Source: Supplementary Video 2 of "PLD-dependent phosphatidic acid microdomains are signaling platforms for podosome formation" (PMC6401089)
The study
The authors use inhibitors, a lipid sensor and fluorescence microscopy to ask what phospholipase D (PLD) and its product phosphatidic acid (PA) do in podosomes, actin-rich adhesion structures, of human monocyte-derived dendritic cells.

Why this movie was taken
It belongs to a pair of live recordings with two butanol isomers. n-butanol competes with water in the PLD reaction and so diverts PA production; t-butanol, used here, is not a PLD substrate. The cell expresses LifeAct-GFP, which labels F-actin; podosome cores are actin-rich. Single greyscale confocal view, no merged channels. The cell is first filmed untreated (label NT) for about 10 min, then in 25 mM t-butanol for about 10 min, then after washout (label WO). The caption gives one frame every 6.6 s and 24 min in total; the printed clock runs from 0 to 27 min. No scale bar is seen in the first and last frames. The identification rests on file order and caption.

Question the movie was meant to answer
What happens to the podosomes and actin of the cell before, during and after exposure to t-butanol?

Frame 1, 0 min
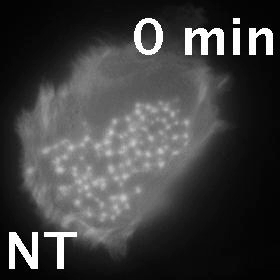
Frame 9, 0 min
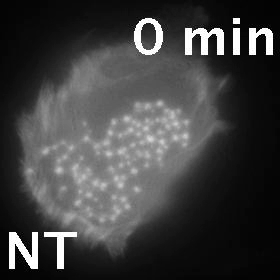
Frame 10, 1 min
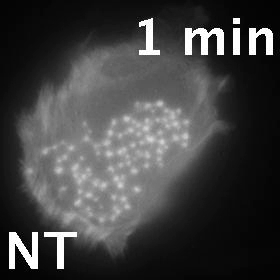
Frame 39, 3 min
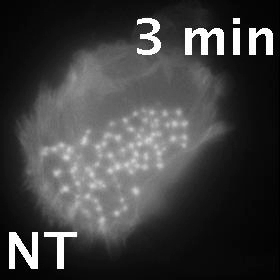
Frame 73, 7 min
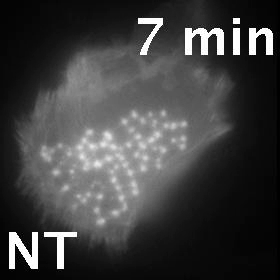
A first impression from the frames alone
A second podosome site is reused, with minutes of vacancy between visits. Seen: an outlying core lies at almost the same place in the early untreated period, again around 10-16 min, and at about 25 min, when a lone core appears there briefly. The sampled frames between roughly 17 and 24 min show no core at that spot, although one lies a short way inward until about 19 min. The notes called the late core an isolated event and described site reuse only for the straight-edge gap. Inference: the membrane or adhesion plaque may keep a mark (integrin ring, lipid patch, matrix change) that outlasts core F-actin, so nucleation returns to preferred places. Chance coincidence in a densely used area is a serious alternative.

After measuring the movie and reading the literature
Lone podosome returns to its vacated spot
In this one cell an actin adhesion dot held a spot for about 15 minutes, vanished for about 6 minutes and then formed again within about a pixel of it; 7 of 38 new dots in the cell reused old spots against about 2 expected by chance, a behaviour already published for podosomes.

Podosomes are short-lived actin columns ringed by integrins. The first reader noticed a core at the border of the array that seemed to come, go and return, and proposed that something at the membrane or matrix remembers the site.

The pixels show a simpler history. A core sat within about 2 px of (44,152) from the start to about frame 150, with a dim spell near 96-104, so the supposed early and middle visits are one stay. It faded, revived near 163 and was gone by about 175. No dot remains in the mean of frames 178-234. A core flickered up at (43,152) from about 236-241, peaked at 254 and was gone by 267. That is one vacancy of about 6 min and one return.

One return, picked by eye, proves little. I therefore asked whether new cores land on old sites more often than on equally empty positions nearby. In this cell 7 of 38 did, against 2.3 expected. The excess holds with three-neighbour matching (7 of 36 against 2.1), with residual signal matched (7 of 35 against 1.9) and without the focal site (6 of 37 against 2.2). It falls away when births are displaced by 4-5 px. Against it, isolated births alone are not significant (3 of 12 against 1.3).

The other movies are mixed. The PLD1-inhibitor cell agrees (7 of 35 against 3.1 with long vacancies), without a remnant control. The n-butanol cell agrees at first (10 of 50 against 2.8), but only 3 of 31 against 1.8 remain once births with raised vacancy signal are removed. The TIRF movie is not significant and the PLD2 movie gave no result. Each is one cell, with thresholds set after viewing, so P values are guides.

Site reuse in this cell is supported; its cause was not tested, since only LifeAct is imaged. The likely cause is published: in mouse dendritic cells a long-lived beta2-integrin array hosts the return of cores at about 17% of sites (PMC4179490). The rate here, 7 of 59 vacated sites, is of that order under a stricter rule. The source paper does not describe reuse in the parts read, and its Fig. 1 and Fig. S1 could not show it, but it cites MT1-MMP islets as podosome memory. Either candidate fits.

The only part I did not find in print, memory through n-butanol dissolution, did not survive the strict remnant filter and is given 0.12. Filming integrin or MT1-MMP with LifeAct would decide the cause. This is a sound but known behaviour.

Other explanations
1. Chance in a densely used area. For: a random local draw hits an old site with probability 0.08 at the focal birth, and this site was picked by eye; isolated births 3 of 12 against 1.27, P=0.11. Against: population excess and its fall with displacement, which holds without the focal site. About 0.35 for the focal event, 0.12 for the population.
2. Neighbour spacing dictates the hole that is refilled. Against: excess persists with three-neighbour matching; nearest neighbour 21 px away at the focal site. About 0.1.
3. The core never fully left. Against, in this cell: no dot in the vacant average; births with vacancy signal below the local 80th percentile keep the full excess, 7 of 34 against 1.82. For, in the n-butanol cell: the same filter leaves 3 of 31 against 1.83. About 0.1 here, about 0.5 for the n-butanol result.
4. Protease islets (MT1-MMP) or a matrix mark. Compatible, not separable with LifeAct. About 0.25.
5. Drift, duplicate frames, fixed pattern. Duplicates removed, drift about 1 px or less, signal rises and falls. Below 0.03.

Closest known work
PMC4179490 (opened): mouse dendritic cells; cores return to the same location within a long-lived beta2-integrin array at about 17 +/- 3% of sites (810 podosomes, six plaques). Same: cell type and behaviour. Differs: mouse cells, integrin imaged, no butanol. Left as new here: only a human-cell example, a gap of about 6 min and a local random control.
PMC6401089 (source, opened): cites its reference 65 on MT1-MMP islets as podosome memory; that paper was searched for, not found and not opened.
PMC10202956 (abstract only): podosome oscillations and waves; may explain flicker, not return after minutes of vacancy.

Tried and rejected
Drift, duplicate frames and fixed pattern as causes. A persistent faint core at the focal site: none seen. Occupancy-rank test: weak, mean rank 0.59-0.63, z 1.35-2.74. Changing thresholds, vacancy, radius and annulus kept a 2.4-4.9-fold excess in the main movie, P from 0.0004 to 0.046. The first run on the inhibitor movies returned nothing and was rerun on crops, where the PLD2 part again returned no result. Claim dropped on rechecking: that n-butanol washout shows a memory independent of phosphatidic acid. The early outermost core at about (29,172) is another site, not seen in later frames shown.

